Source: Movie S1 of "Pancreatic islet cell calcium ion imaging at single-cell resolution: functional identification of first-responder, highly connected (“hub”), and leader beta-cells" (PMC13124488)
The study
The authors give a protocol for isolating mouse islets, imaging calcium in them at high speed, and measuring calcium dynamics both across the whole islet and in individual beta-cells.

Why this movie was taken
It is the example recording for the protocol. One isolated islet from an Ins1Cre:GCaMP6f mouse (C57BL/6J background), cultured overnight, is filmed in a single confocal plane. Only beta-cells express GCaMP6f (green, brighter when cytoplasmic calcium rises; the sensor is cytoplasmic, so nuclei look dimmer). Glucose starts at 3 mM and is raised to 11 mM, then 25 mM; KCl is added for about the last 3 min to force depolarization (labelled 30 mM in the frame, 40 mM in the text). Solutions are pipetted into the dish, which can shift position or focus. Recorded at 2 Hz; the printed clock runs from 0 to 41:56 min (2516.5 s). Single panel, condition label at lower left, scale bar 15 µm.

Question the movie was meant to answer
How does calcium change over time and across the beta-cells of one islet as glucose is raised and KCl is then added?

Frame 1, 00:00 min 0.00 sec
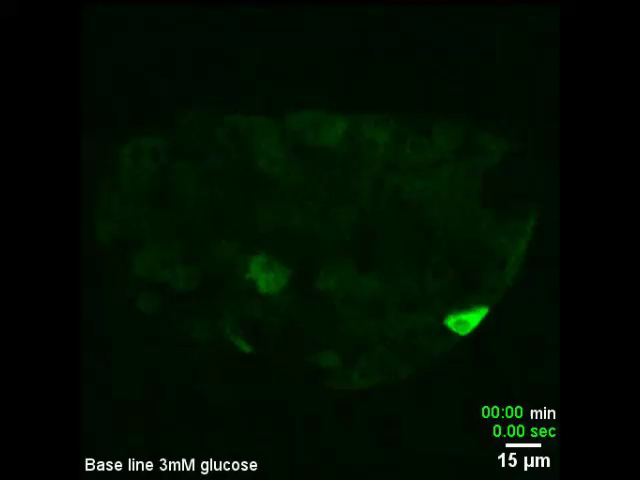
This is a living mouse islet, a cluster of endocrine cells about 180 µm across, in which only the beta-cells carry GCaMP6f. Beta-cells read glucose through their metabolism. As known from other work, glucose enters by GLUT2, is phosphorylated by glucokinase and raises ATP/ADP, which closes KATP channels. The membrane then depolarizes, voltage-gated calcium channels open, and the calcium that enters triggers insulin exocytosis. Connexin-36 gap junctions electrically couple neighbouring beta-cells, so they tend to stay silent together at low glucose and oscillate together once it rises. The glucose steps will test this whole chain, while KCl will bypass metabolism and depolarize the cells directly.

At 3 mM glucose the islet is at rest: most beta-cells are barely visible, as expected if open KATP channels hold them hyperpolarized and cytoplasmic calcium low. A few show faint cytoplasmic rings around dimmer nuclei. Silent beta-cells and unlabelled alpha- or delta-cells cannot yet be told apart in the dark areas.

Two cells stand out, a very bright one at the islet edge with a clear nuclear shadow and a moderately bright one further inside. They may have high calcium, from spontaneous activity or isolation damage, or simply more sensor; one frame cannot separate these.

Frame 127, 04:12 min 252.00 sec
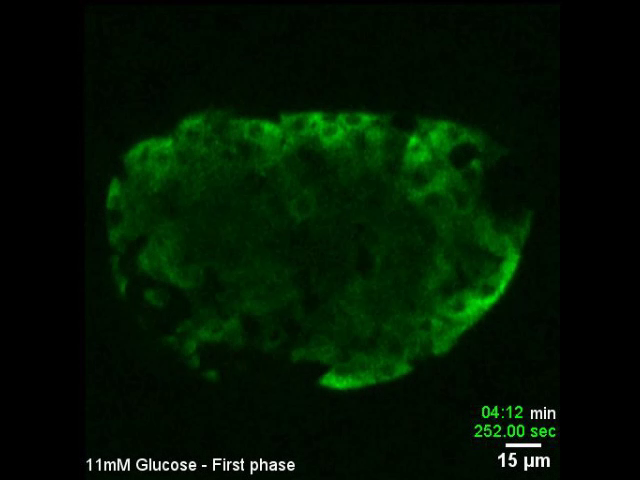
The beta-cells have entered their first-phase response to 11 mM glucose. Before that, at 3 mM, a few cells were spontaneously active while the rest stayed dark. The bright edge cell lost most of its signal within six seconds, so it was ending a calcium transient. The central-left cell flickered from about 00:54 to 03:06, dropping and recovering at least six times. The small cell at the lowest left margin fired near 01:30 and 02:00–02:30, and a ring-shaped lower-left cell came on by 02:54. These cells probably cross threshold alone because open KATP channels in quiet, coupled neighbours stop activity from spreading.

After the switch, calcium rises first at 03:30 along the lower edge and in a few left-flank cells, then at 03:36 along the upper-left rim, and by 03:48–03:54 on the upper edge and right rim. This fits KATP closure and entry through voltage-gated channels. The early groups probably metabolize glucose faster or received it sooner.

The interior dims at 03:12–03:24 before brightening, and the central-left cell's flickering ends then. ATP-driven SERCA uptake can cause such a dip, but disturbance from pipetting could too. The centre is still weaker at 04:12, though it has begun to rise.

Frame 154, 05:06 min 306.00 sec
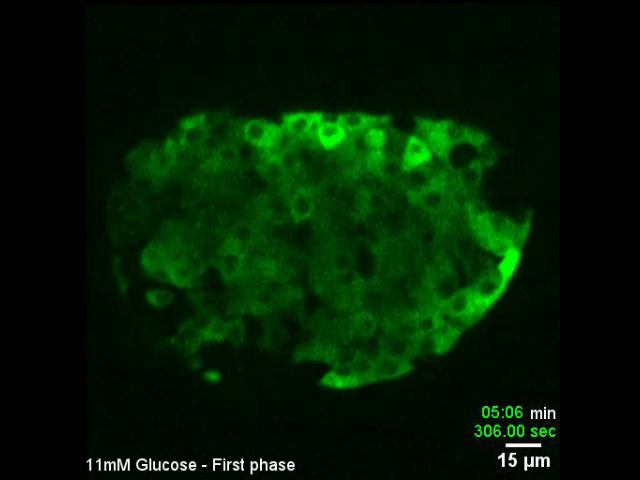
Beta-cells in the islet core are climbing through the first-phase response. Core calcium begins to rise at about 03:50, with the right rim, but reaches half of its eventual rise at 04:30–04:42, some 20–30 s after the upper edge and right rim. Cytoplasmic rings around central nuclei are visible by 05:06. The core therefore starts with its neighbours and rises more slowly, while light loss with depth probably explains why it stays dimmer. Glucose diffusion, metabolism and gap-junction current from active neighbours could each set that slope.

The climb on the right, upper edge and core is not smooth. Shared small dips at 04:24, 04:36 and 04:54 interrupt it every 12–18 s, while the lower edge and left flank barely follow. The right half is probably already firing coupled, short bursts, although samples six seconds apart may distort that interval.

A few cells on the upper edge and one on the right flank keep brightening, although sensor level may exaggerate differences between cells. Left-flank cells drop to about half within six seconds at 05:06, while cells just inside stay bright. Such a fast fall in one region fits repolarization, with calcium-channel closure and pumping.

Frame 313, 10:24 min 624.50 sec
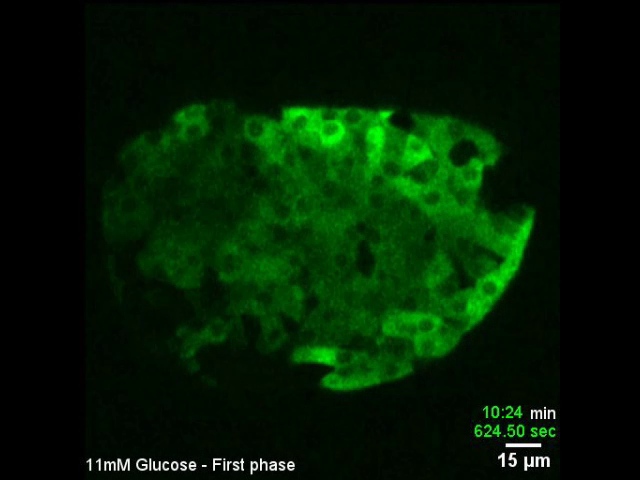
The beta-cells have settled into two regimes at 11 mM glucose: the right side and core hold raised calcium without a clear trough, while the left half oscillates as one coupled group. Left-flank, left-tip and upper-left cells reach troughs within about six seconds of each other near 06:12, 07:12, 08:24, 09:18 and again at 10:24, so their period is close to one minute. The left-flank fall at 05:06 was the first of these troughs. The oscillation shrinks toward the islet centre, where cells dip only by about a fifth or less. Gap-junction current probably aligns the left half and loses its grip at this border. In mouse islets, calcium-activated and KATP potassium currents are known to end such bursts; they probably do so here.

The small cell at the lowest left margin follows roughly the same rhythm. The ring-shaped cell near it does not: it is off at 06:54, on from about 08:06 to 09:00 and off again, suggesting weak or separate coupling.

The lower-right edge cell that was bright at the start of the recording flares at about 05:54, 07:00 and 08:42 while its neighbours stay steady. It probably adds its own calcium entry or store release to theirs. The rest of the right rim relaxes slightly, while some inner and lower-edge cells brighten later.

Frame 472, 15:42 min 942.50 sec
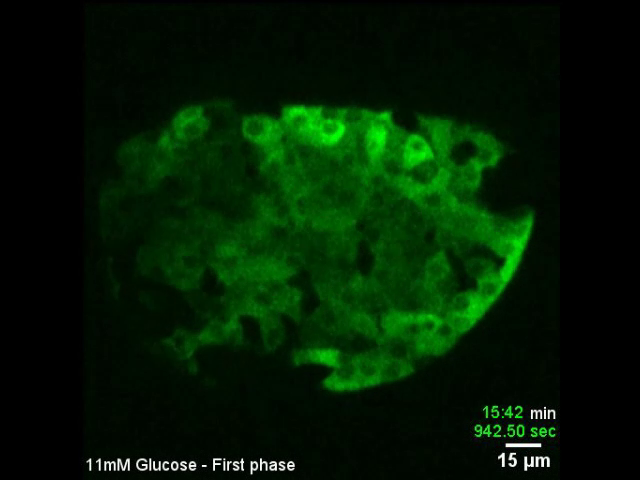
The islet still behaves as two territories, but the border between them moves. Beta-cells on the far right hold calcium raised throughout. On the left, the regular one-minute rhythm breaks down after 10:24: left-flank cells reach only about half of their earlier peaks, and the left tip, upper-left rim and lower-left groups switch on and off at different times. Coupling within the left half therefore seems looser, or its cells fall closer to threshold, though slow drift could lower the left-flank signal.

The clearest event is a silencing that spreads. Left cells begin to fall at 13:31, and the loss reaches central cells and the left part of the upper edge by 14:01–14:07, where upper-edge calcium falls by more than half. It crosses about 50 µm in 18 s, roughly 3 µm/s. Gap-junction calcium waves in islets are reported at 20–200 µm/s [PMC3554663], so neighbouring groups probably end their bursts one after another instead of following one fast electrical wave. A central-left patch is spared. Recovery starts in the left tip at 14:13 and is general by 14:25. The left fades again by 15:42.

The lower-right edge cell flares again from about 12:42, peaks at 13:00 and declines over nearly a minute, with smaller flares near 14:12 and 15:36. Its neighbours stay steady, so it keeps an extra source of calcium.

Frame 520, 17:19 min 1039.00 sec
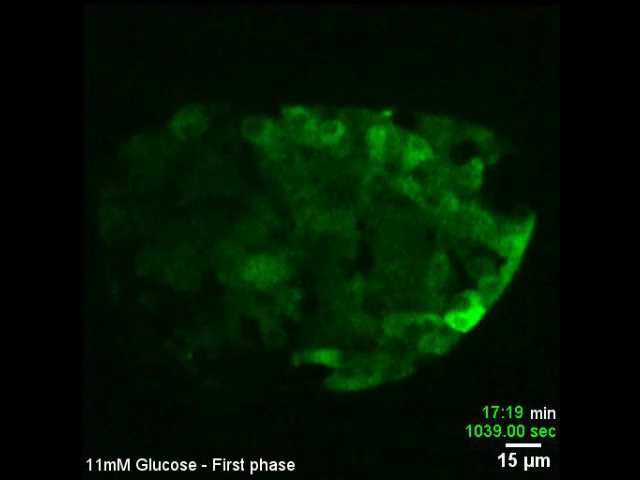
The beta-cells come close to islet-wide activity, then shut down almost everywhere. By 16:00 the quiet left flank has raised its calcium again, and at 16:49 nearly the whole plane is active. The left tip and upper left are falling by 16:55 and are near their floor at 17:07, while the right still holds. The upper edge drops at 17:13, then the core and right at 17:19, their first clear shared trough. The two territories therefore differ in burst timing and are not fully separate.

The shutdown again starts on the left and takes roughly 15–20 s to reach the right. Potassium currents probably end the left's burst, and coupling may then pull down the right, although the right's own burst ending is equally possible. Cell outlines and gaps keep their shape, so a focus change explains little. The central-left patch stays comparatively bright, as it did during the 14:01 silence.

The lower-right edge cell, the same one that was bright at the start and flared repeatedly, begins to brighten by 17:07 and stands out as its neighbours fall. Its rise starts before their shutdown, so it is not simply released by it. Partial electrical isolation or store release could explain this.

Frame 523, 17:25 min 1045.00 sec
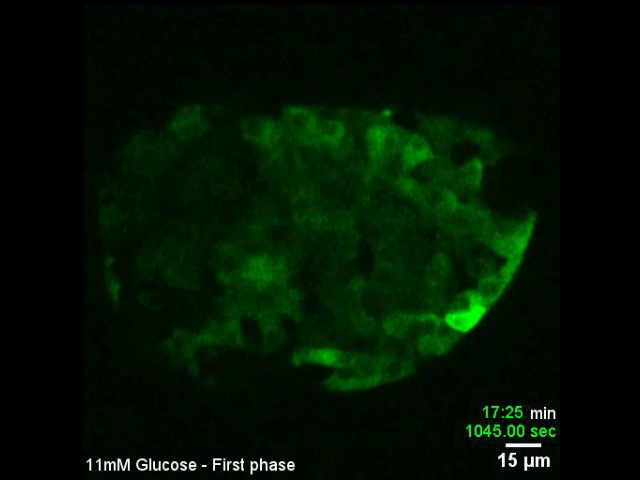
The shared trough is already breaking up: beta-cells along the lower-left margin raise calcium again while the upper edge is still shutting down. In six seconds a band of lower-left cells goes from nearly dark to clearly visible, and the central-left patch stays active. Meanwhile the ring-shaped upper-edge cells, the upper-right group, the core and the right rim lose more signal and reach their floor. The left began fading first, so its lower part may simply be first to recover enough to reopen calcium channels, as potassium currents wane. The left flank and upper left remain dark, again showing that this half is not one unit.

The upper-edge decline lasts more than ten seconds, longer than GCaMP6f's own decay, so it probably reflects calcium being pumped out or into the ER, or cells stopping at different times. The islet's gaps and cell pattern stay in place on the right, so the fall reads as calcium and not as a plane shift.

The lower-right edge cell is still near its peak, so this flare is a sustained event of many seconds and runs against the trough around it.

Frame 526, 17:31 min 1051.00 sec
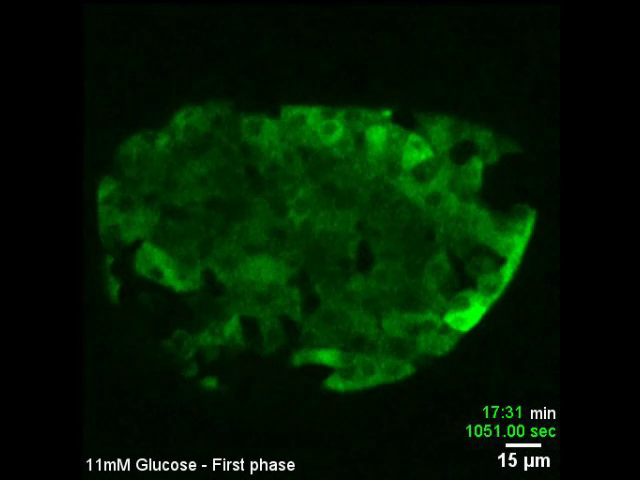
The beta-cells restart together: within six seconds calcium rises again along the left flank, the left tip, the upper left, the core, the upper edge and the right, ending the shared trough. Two adjoining left-tip cells go from almost dark to among the brightest on that side. The lower-left band had already recovered by 17:25 and changes less now, so the restart reached it before the rest of the islet. Depolarization probably spread from there through gap junctions as potassium currents waned, although the regions could also have recovered independently, and six-second steps cannot trace a wave.

The right side rises by a smaller fraction than the left because its trough was shallower, while the central-left patch and the lower-right edge cell change little, having stayed active throughout. The almost simultaneous return over the whole plane contrasts with the 15–20 s that the shutdown took to cross it. Once cells are near threshold, current from restarting neighbours can probably trigger them quickly, whereas burst endings depend more on each group's own potassium currents.

Several gaps among active cells remain dark, probably unlabelled endocrine cells, vessels or spaces, though silent beta-cells remain possible.

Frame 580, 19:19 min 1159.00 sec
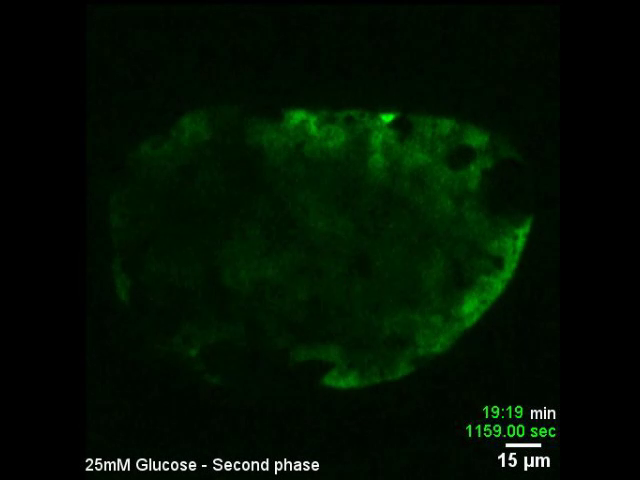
The beta-cells meet 25 mM glucose without an islet-wide calcium rise in the first 80 s. Before the switch the restart is completed: by 17:49 the upper edge and left flank are fully active, and the lower-right edge cell has ended a flare of about 30 s.

As the solution changes at 18:01, and before the islet outline moves, the left flank, upper left and small lowest-left cell drop within six seconds, which fits one more burst ending there. They return to a weaker, steady level at 18:13–18:49 and are off by 19:13. Early SERCA uptake or a brief cooling or mixing effect could contribute.

The core cannot be read as calcium. Its signal falls by more than half over about 25 s, its cell pattern is lost, and the left margin moves inward by nearly 5 µm by 19:01. By 18:37 small dark round profiles show inside the right rim and upper edge that were not visible before. Pipetting probably tilted or shifted the islet, and the added glucose may have shrunk it osmotically.

The right rim and upper edge, still recognizable, decline slowly and then fall faster at 19:19, as a shared trough would begin. More glucose should close more KATP channels, but this has not yet strengthened the response.

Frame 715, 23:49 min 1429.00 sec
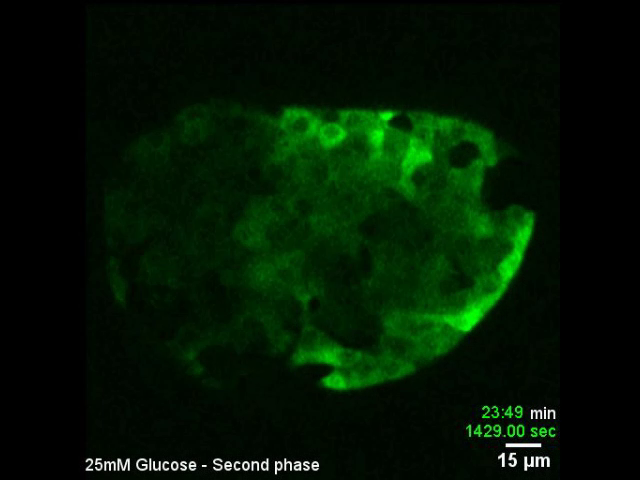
The beta-cells of the right side, upper edge, lower edge and core now burst together, the main change since 25 mM glucose arrived. Their calcium falls to shared troughs near 19:31, 20:31, 21:19, 21:55, 22:37 and 23:25, 36–60 s apart, with brief peaks between. At 11 mM these same cells had held a nearly unbroken plateau. The bursts are short, with calcium above the halfway level for only about 40% of the time, and their peaks on the right stay below the 11 mM level. In islets from the same mouse line, wave frequency also rises between 11 and 25 mM [PMC13456486]. Short bursts are still unexpected if stronger KATP closure acts alone. Osmotic shrinkage from the added glucose may oppose it, since hypertonic medium reduces glucose-stimulated secretion by limiting the depolarizing current of swelling-activated channels [PMC12220942]; here this is a guess.

The lower edge leads the upper right by roughly 3–4 s on average over these cycles, so activity probably spreads upward from it through gap junctions.

The left half stays dim and shows no matching rhythm. Faint rings at its upper rim are still in the plane, so low calcium is likely there, though tilt may deepen it. By 23:49 a stronger burst is under way, and the lower-right edge cell flares within it.

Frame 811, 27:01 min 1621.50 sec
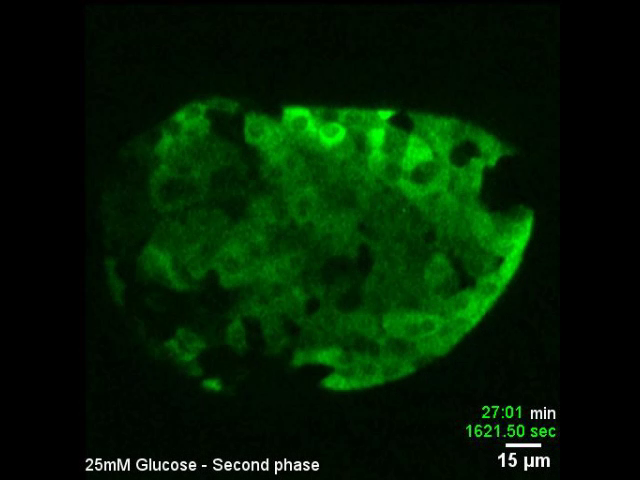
The beta-cells move from short bursts to one long one, and the left half comes back on. The strong burst on the right ends in a shared trough at 24:31–24:37, when calcium in the right side, upper edge, core and lower edge falls together. It restarts by 24:43, and no further shared trough appears through 27:01, so this burst has already lasted more than two minutes. Fuller KATP closure as glucose equilibrates, or recovery from the disturbance of the addition, could explain the change.

On the left, an upper-left ring-shaped cell leads by 24:55, the central-left interior lifts most clearly by 25:25, and cells nearer the left margin and lower left follow through 27:01. Gap-junction current from the active right probably helps recruit them. Part of this recovery is optical: cell borders, nuclear rings and gaps across the islet come back toward the pattern seen before the glucose addition. The earlier left-side silence is therefore reversible and partly focal, making lasting metabolic failure less likely.

The lower-right edge cell flares from 23:49 to 24:25, falls with the shared trough and flares again at 25:01–25:13 before relaxing slowly. Its calcium now follows the islet's bursts while exceeding them. The outermost left flank remains mostly dark.

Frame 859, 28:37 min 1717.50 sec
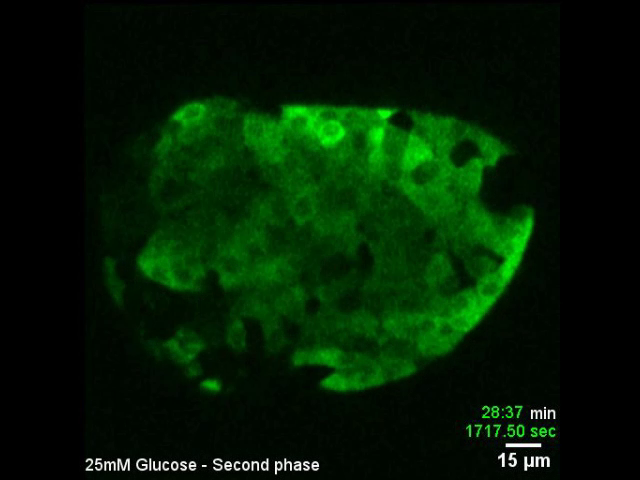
The beta-cells are holding one long burst at 25 mM glucose: calcium stays raised along the right rim, upper edge, core and most of the left half, with no shared trough since the restart at 24:43, nearly four minutes before. On the left this is much longer than its one-minute cycles at 11 mM, which fits stronger KATP closure leaving less current to repolarize the cells. On the right it only restores the kind of plateau those cells already held at 11 mM, at a similar level, so the higher glucose has not clearly raised their calcium.

Cells at the tip of the central-left territory brighten, most clearly by 28:07, and stay bright, as does an upper-left ring cell, suggesting recruitment is still finishing there. The small lowest-left cell, which came on only at about 27:00, nearly goes dark at 28:07 but is back by 28:19 while its neighbours stay lit, so it can repolarize alone and is probably weakly coupled.

The upper-left gap fills in and nuclear rings soften there, so slow drift probably contributes to the left-side changes.

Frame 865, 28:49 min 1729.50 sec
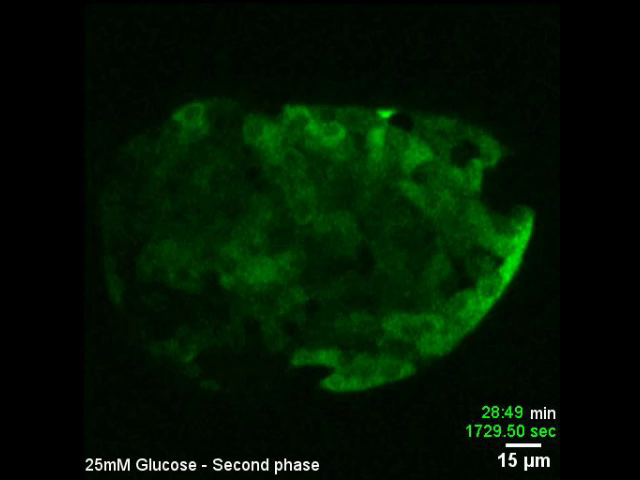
The beta-cells end their four-minute burst almost together. Calcium falls steeply by 28:43 across the left tip, upper left, interior, upper edge and upper-right group, and reaches its floor at 28:49. The plateau was therefore one long burst, and this is another shared trough of the kind that recurred every 36–60 s after the switch to 25 mM and last appeared at 24:37. Stronger KATP closure seems to have delayed repolarization without abolishing it. Calcium-activated potassium current, perhaps with some KATP reopening, probably ends the burst. Gap junctions would help spread the shutdown, with pumps then clearing calcium.

The trough is shallower than those early ones. The upper right and core keep a little over half of their signal, the right rim and lower edge more, and the central-left patch again outlasts its neighbours at about four fifths. The small lowest-left cell falls with the rest, so its coupling is weak but not absent.

Cell patterns and gaps stay in place across the right and core, unlike during the glucose addition, so the fall is mainly calcium.

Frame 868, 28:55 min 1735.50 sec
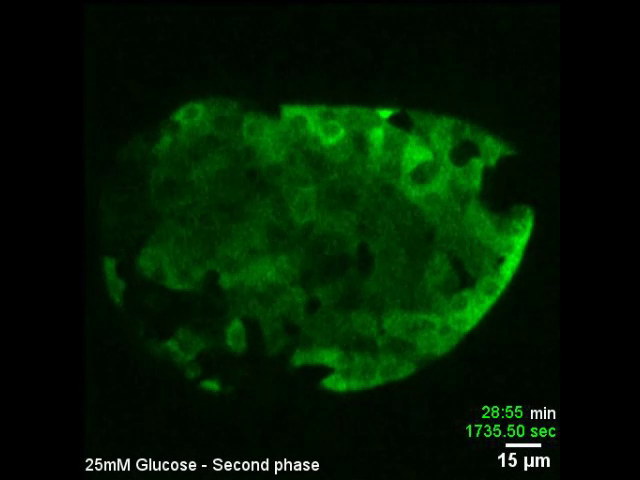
The beta-cells have begun a new burst within six seconds of the shared trough. Calcium in the upper-right group, the right rim and the lower edge returns nearly to its earlier level, and the core recovers most of its loss. The upper edge, left tip and upper left regain only part. As calcium-activated potassium current wanes, strong KATP closure at 25 mM glucose would let the membrane depolarize and reopen calcium channels quickly, with gap junctions helping neighbours restart. The whole trough took only about 12–18 s, and fall and recovery were both nearly simultaneous over about 170 µm of tissue, which argues for electrical coupling between all territories.

The small lowest-left cell and the lower-left band come back with the rest, and so does the central-left patch after its slight dip. The lower-right edge cell also dips with the islet and returns, so in this cycle it is entrained.

The regions differ in how fast they refill. Slower recovery in the upper edge and left tip could reflect a later restart, slower calcium entry or weaker current from neighbours. Six-second steps cannot separate these.

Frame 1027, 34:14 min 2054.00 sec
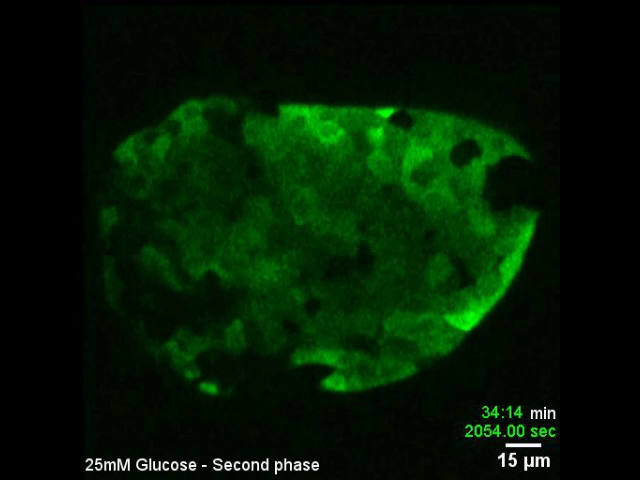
The beta-cells burst as one islet at 25 mM glucose. Calcium on the right, upper edge, core and left interior falls together at about 30:32, 31:50, 33:02 and 34:02, and recovers each time within about 12 s. With the trough at 28:49 the intervals are 102, 78, 72 and 60 s, so the rhythm is speeding up. At 11 mM the right side showed one such trough in more than ten minutes, so 25 mM has changed its pattern from plateau to oscillation. The troughs remove about half of the signal and are brief, as expected if KATP closure quickly depolarizes the cells again. Faster removal of calcium or faster metabolic cycling could shorten the interval; nothing here reports either.

The lower-right edge cell now takes part in every shared trough and then overshoots, peaking 18–24 s after each one. It is entrained by the islet while keeping an extra source of calcium. The small lowest-left cell follows all the troughs and adds dips of its own near 29:49, 31:26 and 32:38, so it is coupled but less stable than its neighbours.

The central-left patch loses least in each trough. The left interior stays weak through 32:25, and changing upper-left outlines by 34:14 show some tilt there, so recruitment cannot be inferred.

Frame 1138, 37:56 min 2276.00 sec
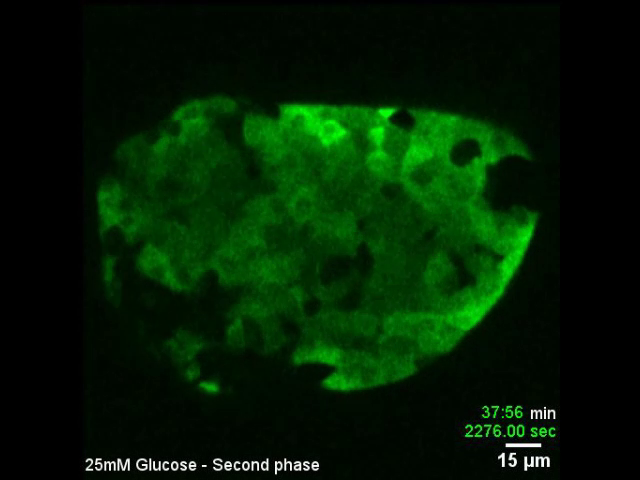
The beta-cells keep bursting across the whole islet, now at a steady, faster pace. Shared troughs fall near 34:56, 35:44, 36:38 and 37:26, 48–54 s apart, which is shorter than the intervals of a minute or more just before. Gaps between cells keep their shape, so these are calcium events. The right side and core fall to about half and the left further, yet calcium is above the halfway level for nearly 80% of each cycle, as expected if strong KATP closure keeps repolarization brief. Potassium currents probably end each burst and gap junctions align the cells.

The lower edge and left side turn down a few seconds before the upper right and core, as the lower edge did in the first bursts at 25 mM. The consistent order suggests that a group at the lower-left side leads, by being more excitable or by ending its bursts first.

The central-left patch loses least in every trough. The small lowest-left cell falls and recovers with the rest. The lower-right edge cell drops in each trough and overshoots within about 6–12 s after the first three, so it is part of the shared rhythm.

Left-tip and left-margin cells also rejoin and cycle, though changing outlines there suggest that tilt contributes to their return.

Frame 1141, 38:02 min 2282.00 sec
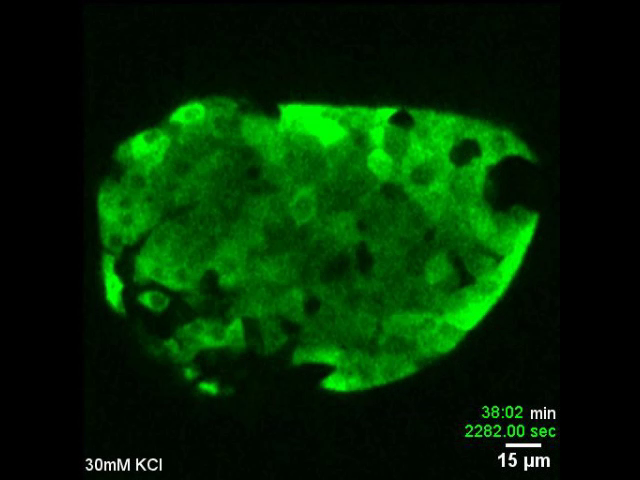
The beta-cells are now being depolarized by KCl, and calcium jumps across the entire plane within six seconds. Raising external potassium shifts its equilibrium potential, so the membrane depolarizes and voltage-gated calcium channels open without any further glucose metabolism. The right side and right rim rise by about 40% above their burst level, and the core and lower edge by about 50%, so the core is not lagging. Signal in the core is higher here than at any earlier time, and the upper-edge ring cells reach display saturation. Glucose alone had therefore not driven these cells to their maximum.

The largest gains are on the left, in cells that had been weak or silent. The ring-shaped lower-left cell, last clearly active near 09:00, lights up in the same place, and left-margin cells become bright and fully outlined. They still have working calcium channels and were silent because they were not depolarized enough under glucose. The islet outline has not yet moved, and gaps keep their shape on the right, so most of this is calcium, though a small plane change on the left cannot be excluded.

The rounded right-side gaps stay dark, making vessels, spaces or unlabelled cells likelier there than silent beta-cells.

